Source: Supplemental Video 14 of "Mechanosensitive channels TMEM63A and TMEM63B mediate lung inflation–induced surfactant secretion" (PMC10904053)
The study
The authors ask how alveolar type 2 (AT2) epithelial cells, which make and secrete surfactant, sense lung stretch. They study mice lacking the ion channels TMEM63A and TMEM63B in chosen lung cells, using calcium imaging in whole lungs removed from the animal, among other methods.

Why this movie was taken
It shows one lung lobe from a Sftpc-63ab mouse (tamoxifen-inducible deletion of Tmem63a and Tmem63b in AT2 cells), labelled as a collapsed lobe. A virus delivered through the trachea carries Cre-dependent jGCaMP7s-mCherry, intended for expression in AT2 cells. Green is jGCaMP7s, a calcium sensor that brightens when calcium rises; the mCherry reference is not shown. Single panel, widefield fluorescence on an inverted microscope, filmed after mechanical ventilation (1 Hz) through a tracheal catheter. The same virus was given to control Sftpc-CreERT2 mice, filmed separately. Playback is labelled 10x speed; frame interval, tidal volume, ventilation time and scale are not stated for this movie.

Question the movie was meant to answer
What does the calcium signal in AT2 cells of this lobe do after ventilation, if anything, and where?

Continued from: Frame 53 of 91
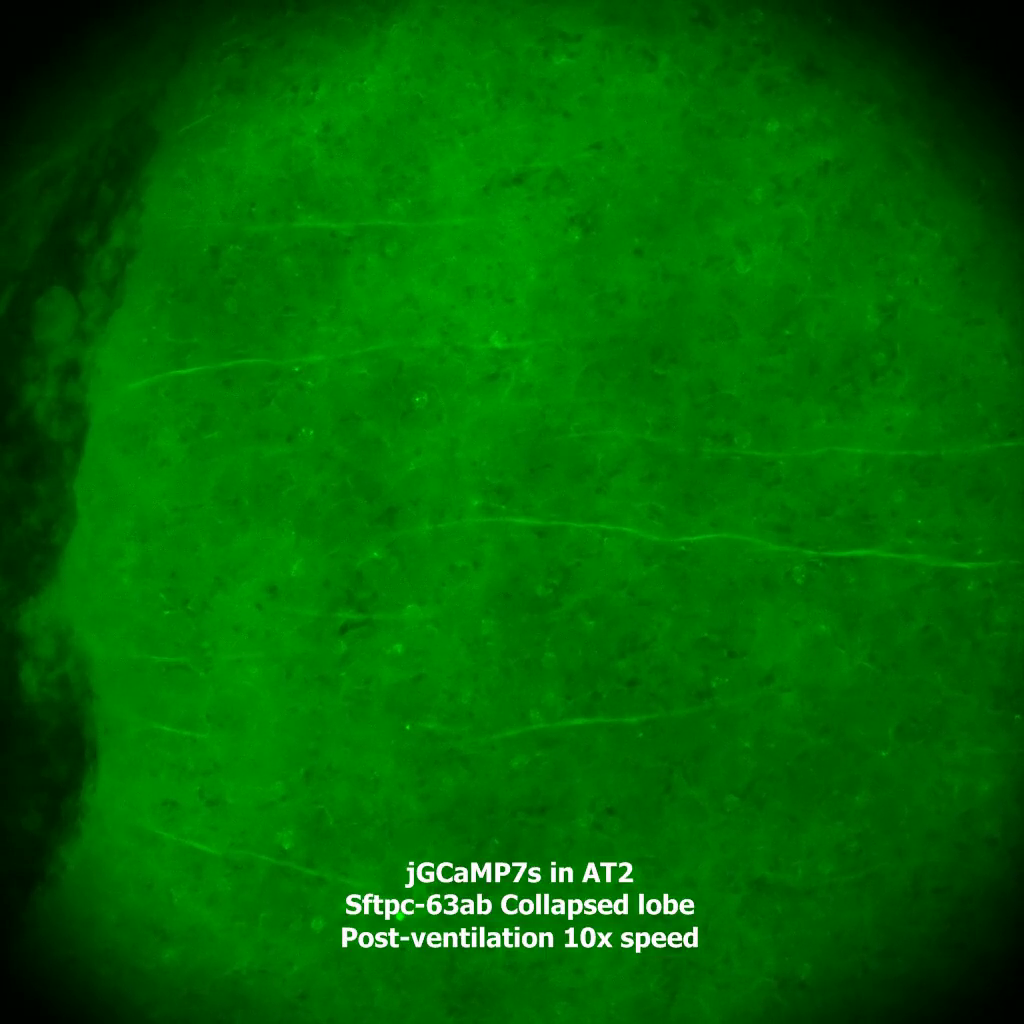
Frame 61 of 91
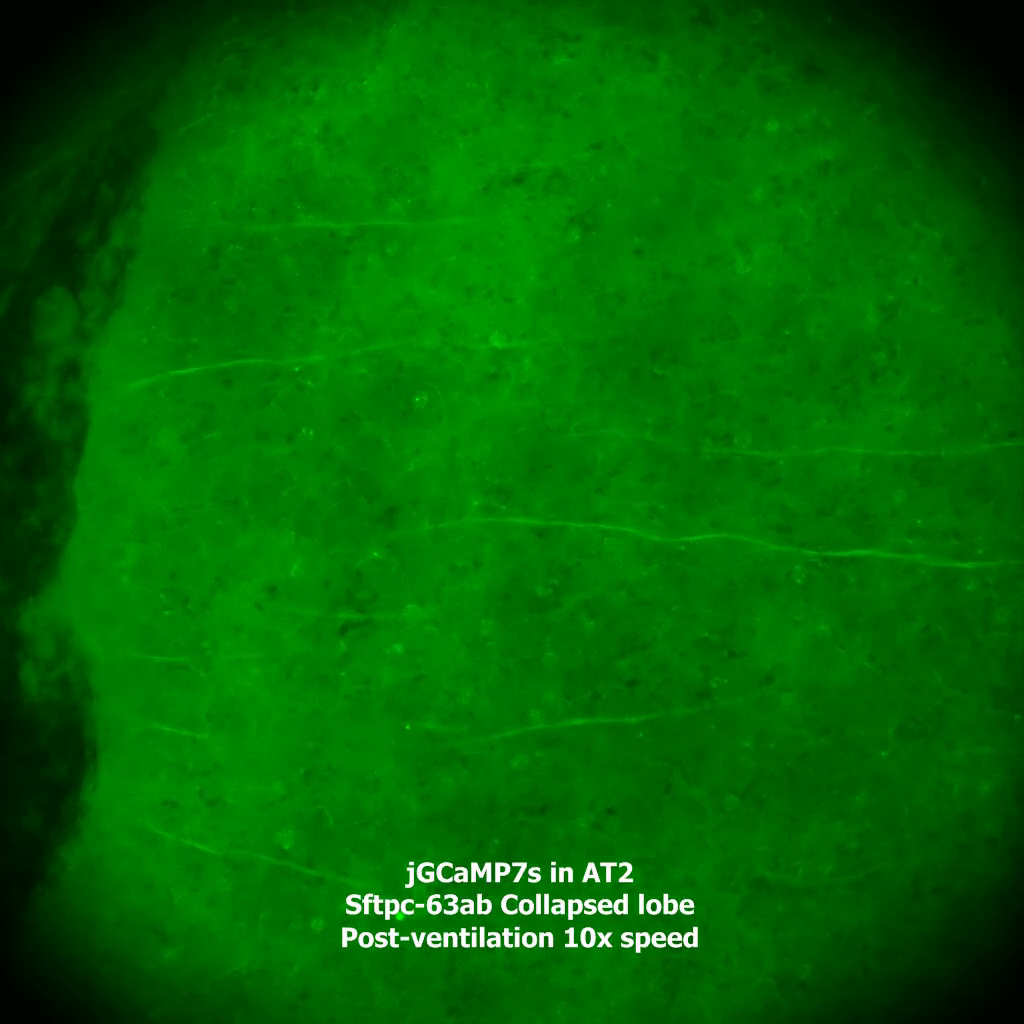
The presumed AT2 cells still show no calcium response: the grainy cells inside the lobe margin and the rounder spots deeper in the parenchyma keep their contrast from frame to frame, and the lobe edge and pleural fibres show no new stretch.

No new cells emerge from the haze either. AT2 cells with low resting calcium could be too dim to separate from the tissue glow, and a large calcium rise would probably make such hidden cells stand out as new spots. Their absence extends the silence beyond the cells already visible, at least near the lobe surface, where widefield imaging sees best. It cannot exclude small rises masked by the glow, or cells without enough sensor. The spots remain presumed AT2 cells, since a constant spot cannot be told from autofluorescence without mCherry.

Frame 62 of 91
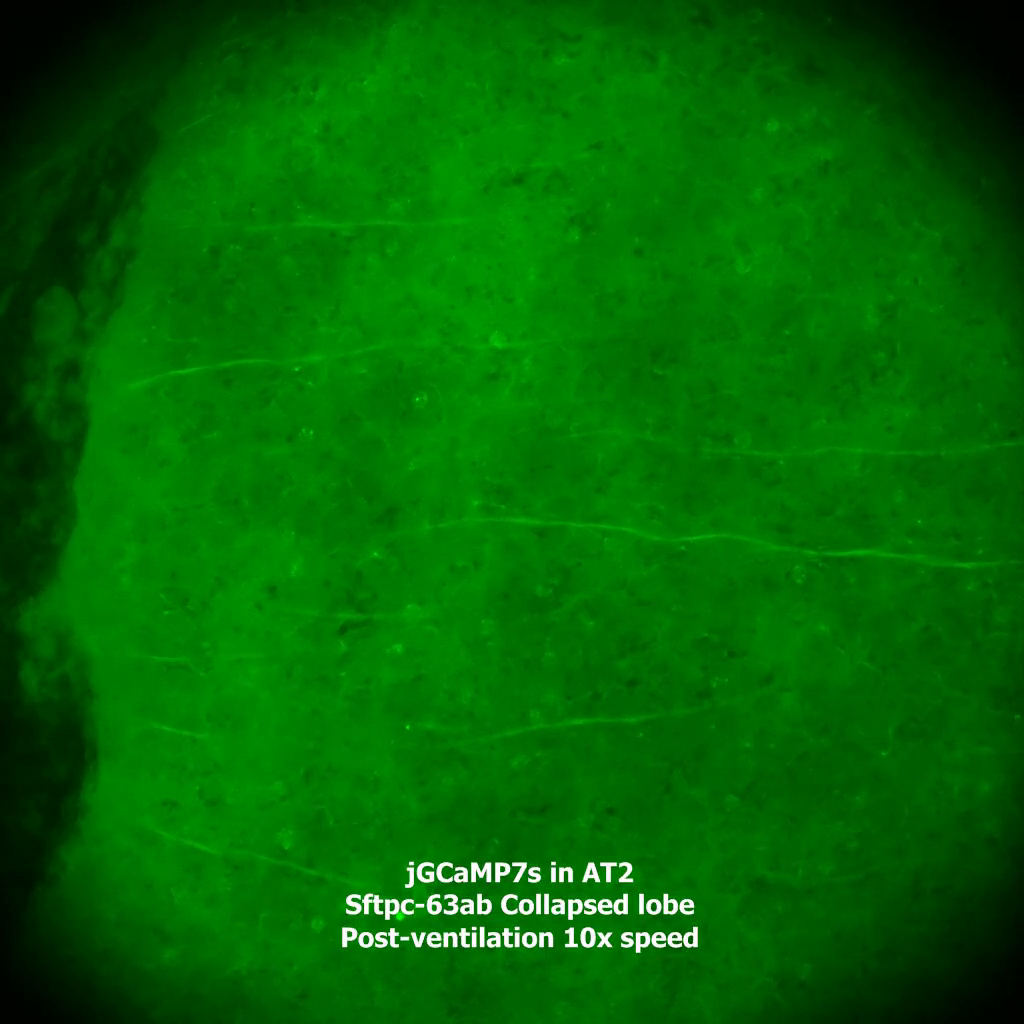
The presumed AT2 cells show no calcium response over this single frame step. The rounded cell beside a pleural fibre and the grainy cells farther inside the lobe keep their positions and their contrast against the nearby parenchyma, and no neighbour lights up. The faintest texture softens slightly across cells, fibres and haze together, which points to video encoding rather than a change in AT2 calcium.

The fibres also keep their course and spacing, so the lobe surface shows no fresh stretch or recoil that could load the cells. The step therefore extends the quiet baseline of an unmoving, collapsed lobe. It fits loss of TMEM63A/B but does not show that this loss is the cause, because cells that received little stretch, or that cannot respond, would look the same.

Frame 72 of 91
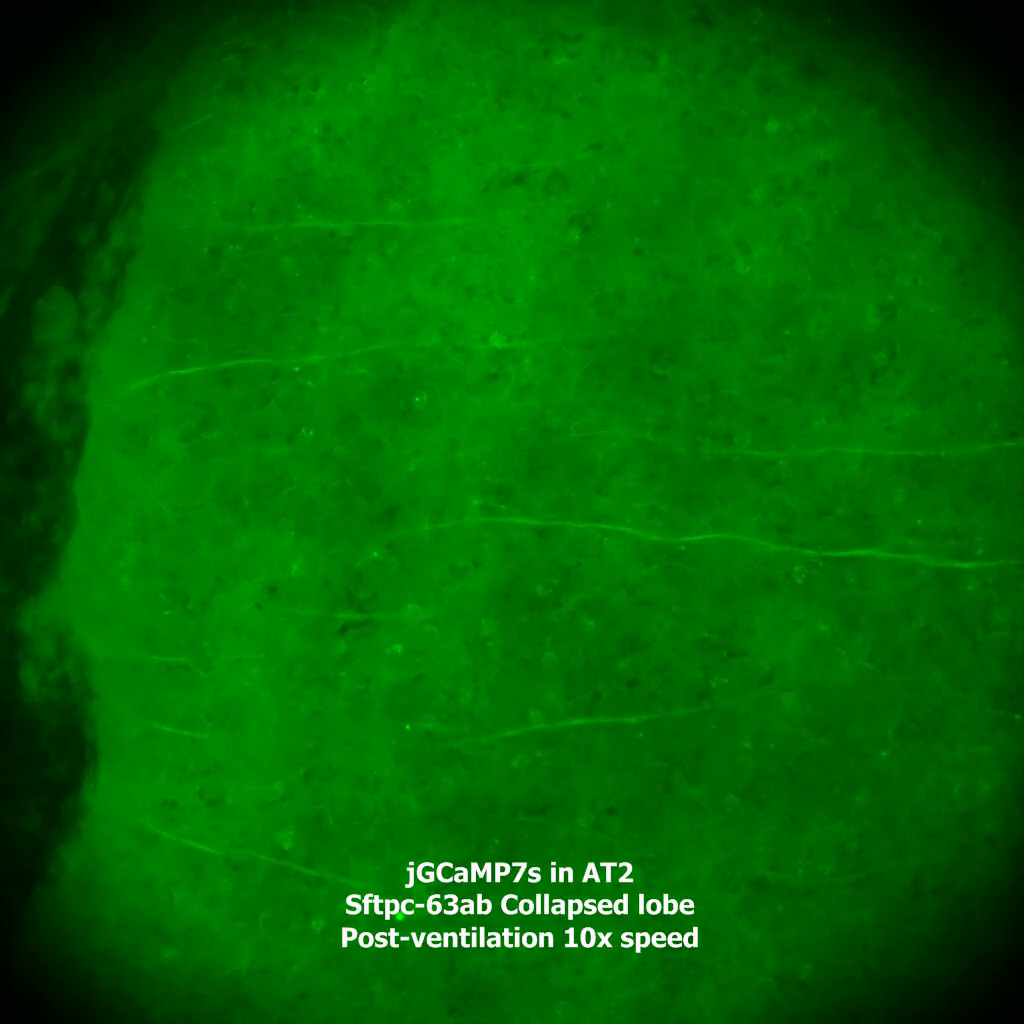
The presumed AT2 cells still show no calcium response: the grainy cells inside the lobe margin and the rounder spots deeper in the parenchyma hold their contrast against the surrounding tissue, with no flare or slow rise. The pleural fibres and lobe edge also stay in place, so no visible inflation or recoil is loading the cells.

Timing limits what this quiet can mean. In other work on cultured AT2 cells, a single stretch raised calcium for less than a minute, while surfactant secretion continued for many minutes. A brief rise during ventilation could therefore have ended before filming, and secretion could outlast it unseen, because jGCaMP7s reports calcium rather than lamellar body fusion. What this interval argues against is large, repeated calcium transients persisting after ventilation in the visible cells. It does not show whether they responded while being stretched, or whether losing TMEM63A/B explains their silence now.

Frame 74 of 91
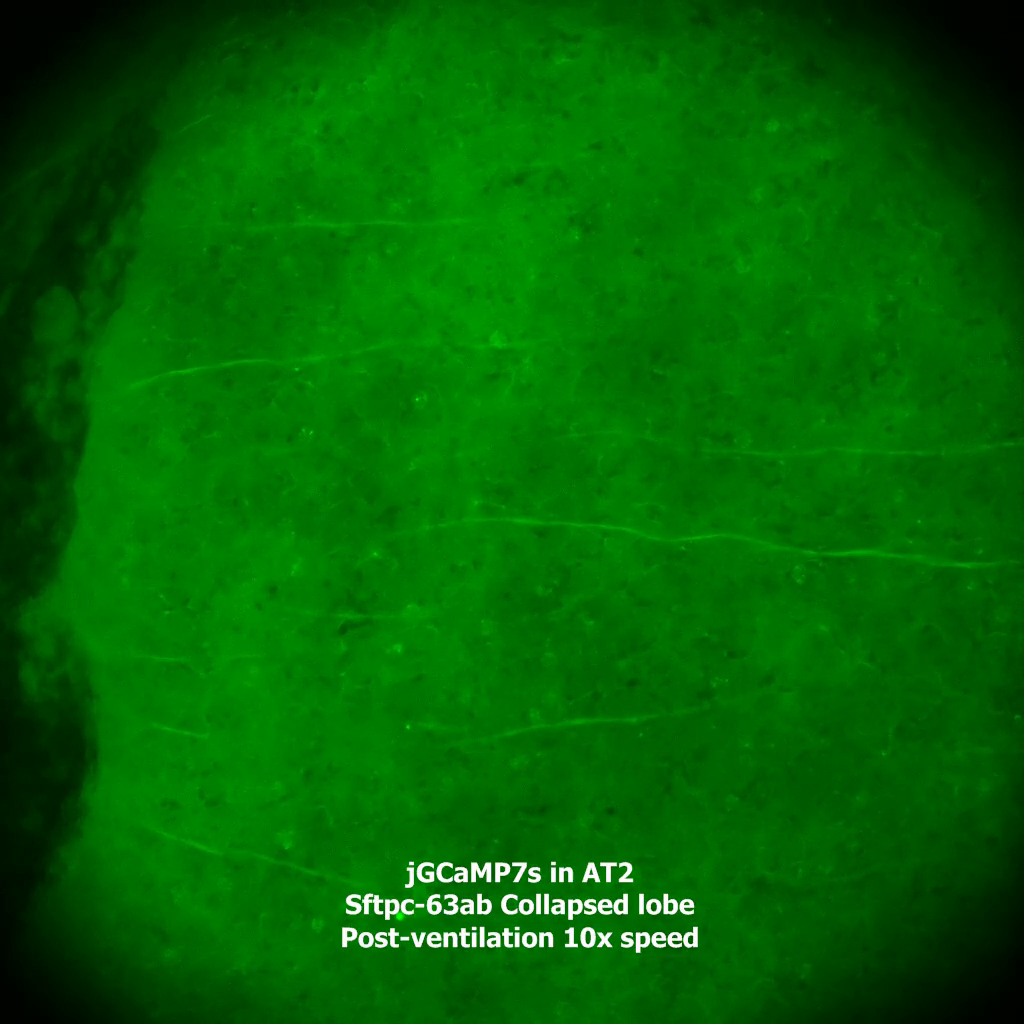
The presumed AT2 cells show no calcium response over these two frame steps. The grainy cells inside the lobe margin, including the cluster beside a pleural fibre, keep their positions and their contrast against nearby parenchyma, and none brightens ahead of its neighbours. The faint change in overall signal and fine texture is shared by cells, fibres and haze, so it more likely reflects illumination or video encoding than AT2 calcium.

The lobe edge and fibres keep their course, so the collapsed alveoli show no sign of reopening or further recoil that would load the cells. The interval is too short to add much: it extends the quiet baseline, in keeping with TMEM63A/B loss, but cells that are unstretched or unable to respond would look the same.

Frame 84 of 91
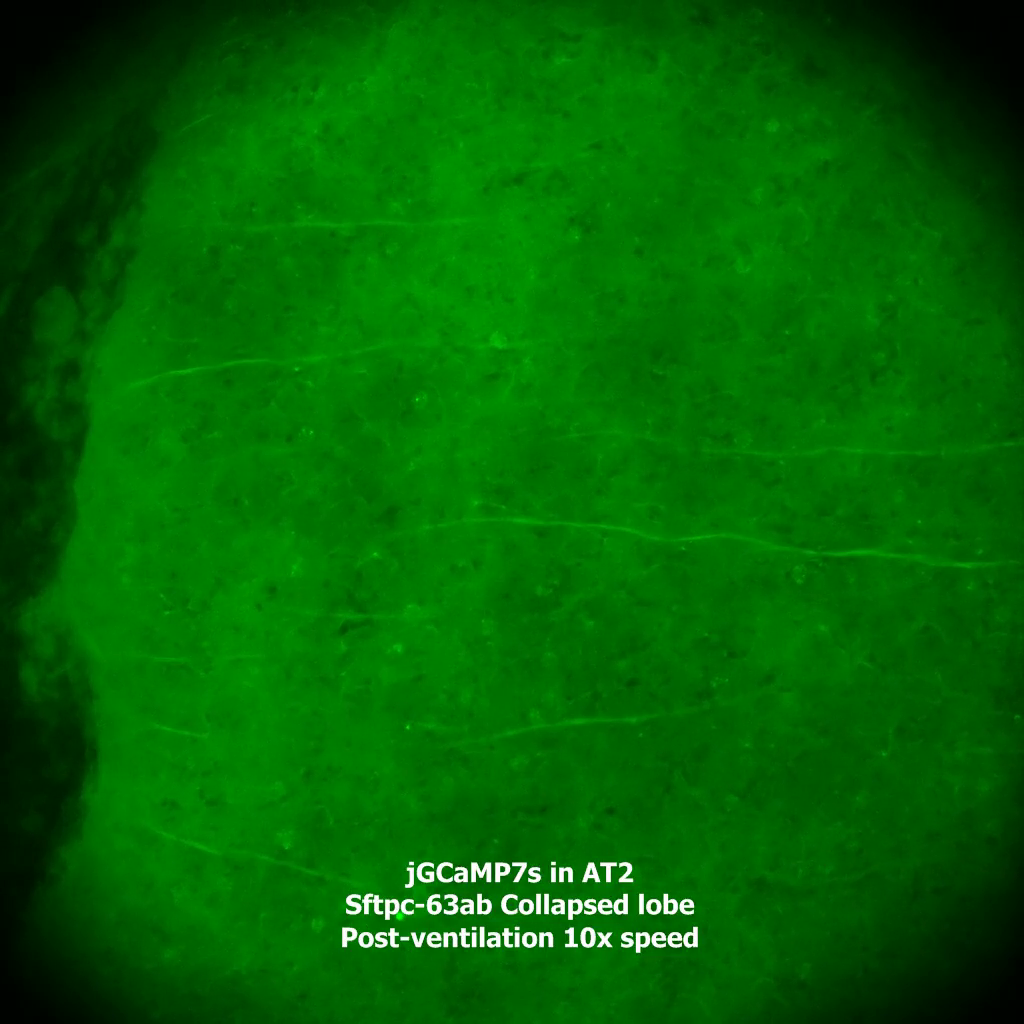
The presumed AT2 cells still show no calcium response: through this interval the grainy cells inside the lobe margin, including the rounded one with a bright internal grain, hold their contrast against the nearby parenchyma. The slight dimming is again shared by cells, fibres and haze, so it does not indicate falling calcium.

Calcium stores inside the cells also give no visible sign of discharging. AT2 lamellar bodies are acidic and take up calcium in other work (PMC2821907), and the endoplasmic reticulum is a further store; substantial release from either should raise cytosolic jGCaMP7s signal without any entry from outside. If the spots are living, sensor-expressing AT2 cells, their stores are probably at rest, though small local release could escape widefield imaging. With the lobe edge and pleural fibres unmoved, nothing visible is stretching the cells, so the quiet fits TMEM63A/B loss without isolating it from the effect of collapse.

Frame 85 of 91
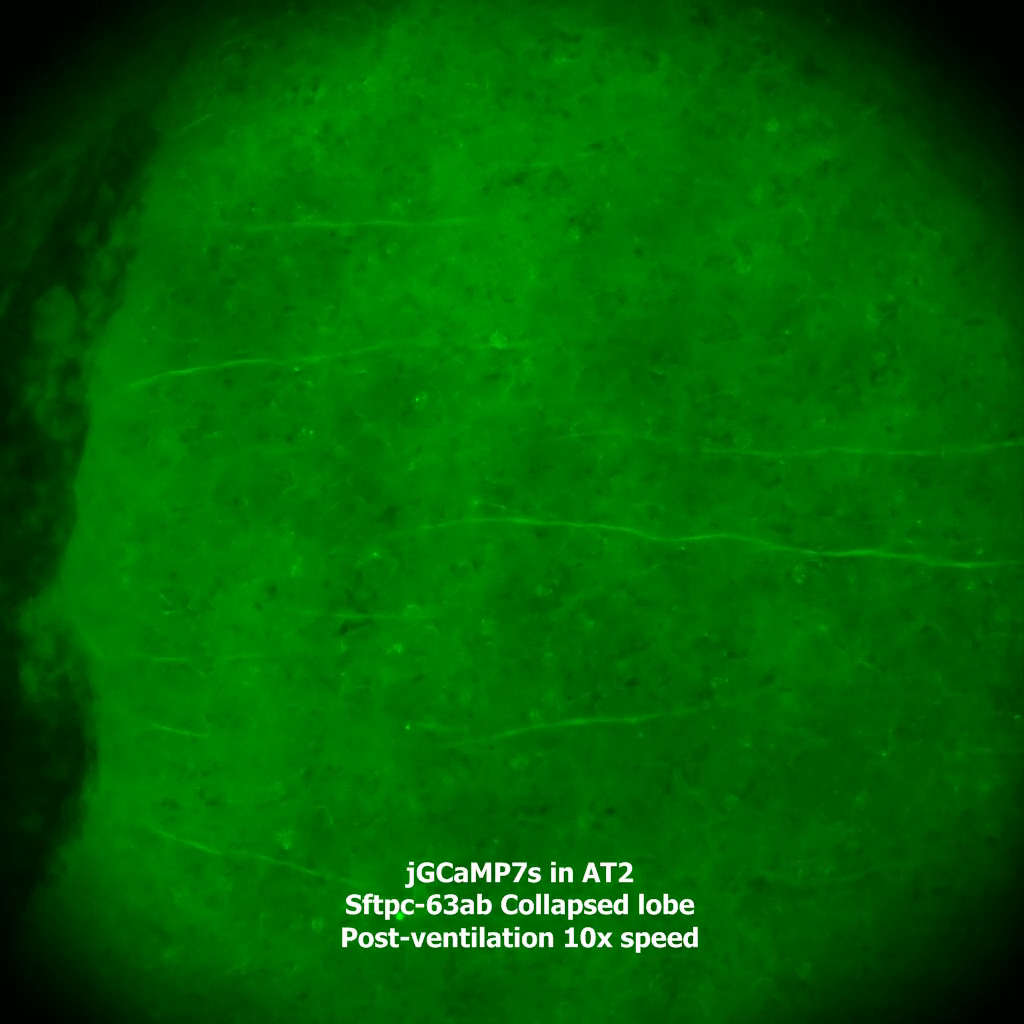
The presumed AT2 cells show no calcium response over this single frame step. The grainy cells inside the lobe margin keep their contrast against nearby parenchyma, and the most intense compact spot in this region stays just as bright. A cell caught at the peak of a transient would be expected to fade as pumps cleared its calcium, so that steady brightness more likely reflects strong sensor expression, sustained calcium or autofluorescence. The fine texture sharpens slightly across cells, fibres and haze together, which points to video encoding.

The lobe edge and pleural fibres hold their course, so no visible stretch or recoil loads the cells. The step otherwise just extends the quiet baseline, without separating TMEM63A/B loss from the effect of collapse.

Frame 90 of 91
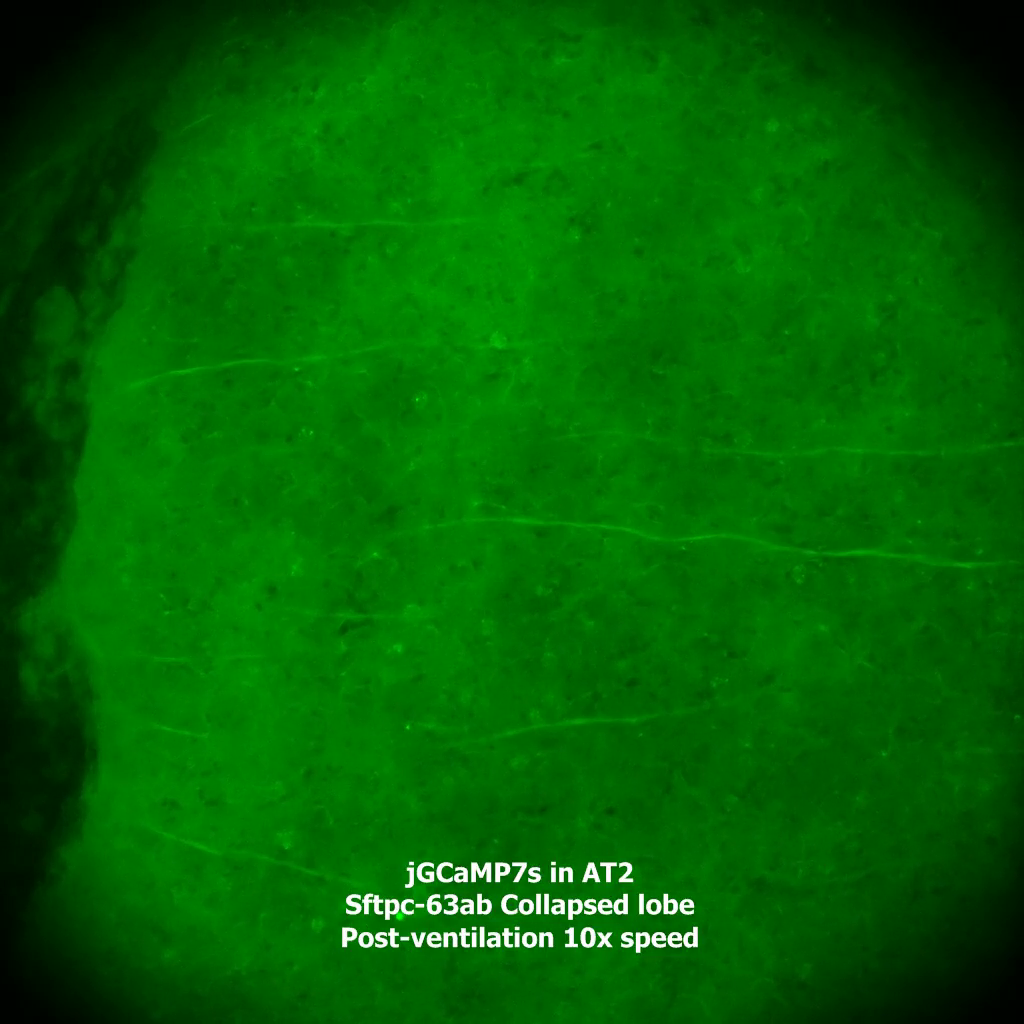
The presumed AT2 cells end this nearly complete recording as they began it, without a visible calcium response. The grainy cells inside the lobe margin and the compact spots beside the pleural fibres keep their contrast against the parenchyma, and the unmoved fibres and lobe edge show no new stretch.

The uniform quiet also bears on the deletion. Cre switches on the sensor and deletes the channel genes, but one cell can recombine the sensor without losing every copy of Tmem63a and Tmem63b. Such a cell might keep some stretch sensing and stand out as a lone active cell, yet none does. Deletion may therefore be thorough, or the collapsed tissue may give residual channels nothing to sense.

For this lobe, the answer is no detectable calcium activity after ventilation, at the margin or deeper. In the study's control lobe, given the same virus and filmed after ventilation, single cells flare one after another, some from haze where nothing stood out before, so flares of that size would be seen here. Attributing the difference to TMEM63A/B loss still requires matched inflation and proof that these cells can respond.

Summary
AT2 cells store surfactant in lamellar bodies and secrete it to keep alveoli open. In other work, stretch raises AT2 calcium and promotes secretion, with TMEM63A and TMEM63B as candidate sensors, probably on lamellar bodies (PMC10904035). Here both genes should be deleted in AT2 cells, and jGCaMP7s reports their calcium after ventilation.

At frame 1 the lobe is a dense sheet with few visible airspaces, consistent with collapse, holding scattered round or grainy spots that are presumed AT2 cells. From frame 1 to 90 no spot flares, oscillates or rises, no wave spreads, and no new cell emerges from the haze. Signal falls by about 17% across cells, fibres and haze, fastest at the start, which fits bleaching or lamp drift. The main spots keep their contrast to the end, including the rounded grainy cell beside the long central fibre. The lobe edge and pleural fibres hold still, so nothing visible stretches the cells. Real time cannot be given, because the frame interval is unstated.

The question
After ventilation, the presumed AT2 cells of this collapsed lobe show no detectable calcium rise, at the margin or deeper. Single-cell rises of about 15% or more above local brightness should have been detected; smaller ones could be missed. The study's control lobe (Sftpc-CreERT2, same virus) behaves differently: individual cells flare at more than forty sites, about twenty of them strongly, and a typical flare takes about seven frames to fade by half. That lobe also looks dense, without the round airspaces seen in an inflatable lobe of the deleted genotype, so a dense appearance alone does not silence AT2 cells. For large transients in visible cells during filming, the answer is clear. For the biology it is partial: the silence agrees with TMEM63A/B loss, but these are single lobes, the control's inflation is not stated, a response may have ended before filming, and without mCherry or a positive stimulus the spots are not proven to be living, responsive AT2 cells.

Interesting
1. Some rounded cells carry bright internal grains that stay fixed throughout. They could be macrophages with autofluorescent lysosomes, or AT2 cells whose lamellar bodies exclude the sensor. I am unsure which. mCherry, lamellar body dye and macrophage staining, plus uninfected lungs, would separate them.

2. In the control lobe the flares are scattered and staggered, and some cells are invisible until they fire. Neighbouring AT2 cells therefore seem to respond separately after ventilation. The same hidden cells may be present in the deleted lobe but never fire, or the sensor may be expressed in fewer cells; confidence is moderate for the first. mCherry counts, then ATP or ionophore, would test it.

3. Long, gently wavy fibres run roughly parallel, inward from the lobe edge. They could be pleural elastin or collagen slackened by collapse, directing how stretch spreads at reinflation. I am moderately confident that they are matrix, but not of that role. Second-harmonic imaging, elastin staining and strain mapping during reinflation would test it.

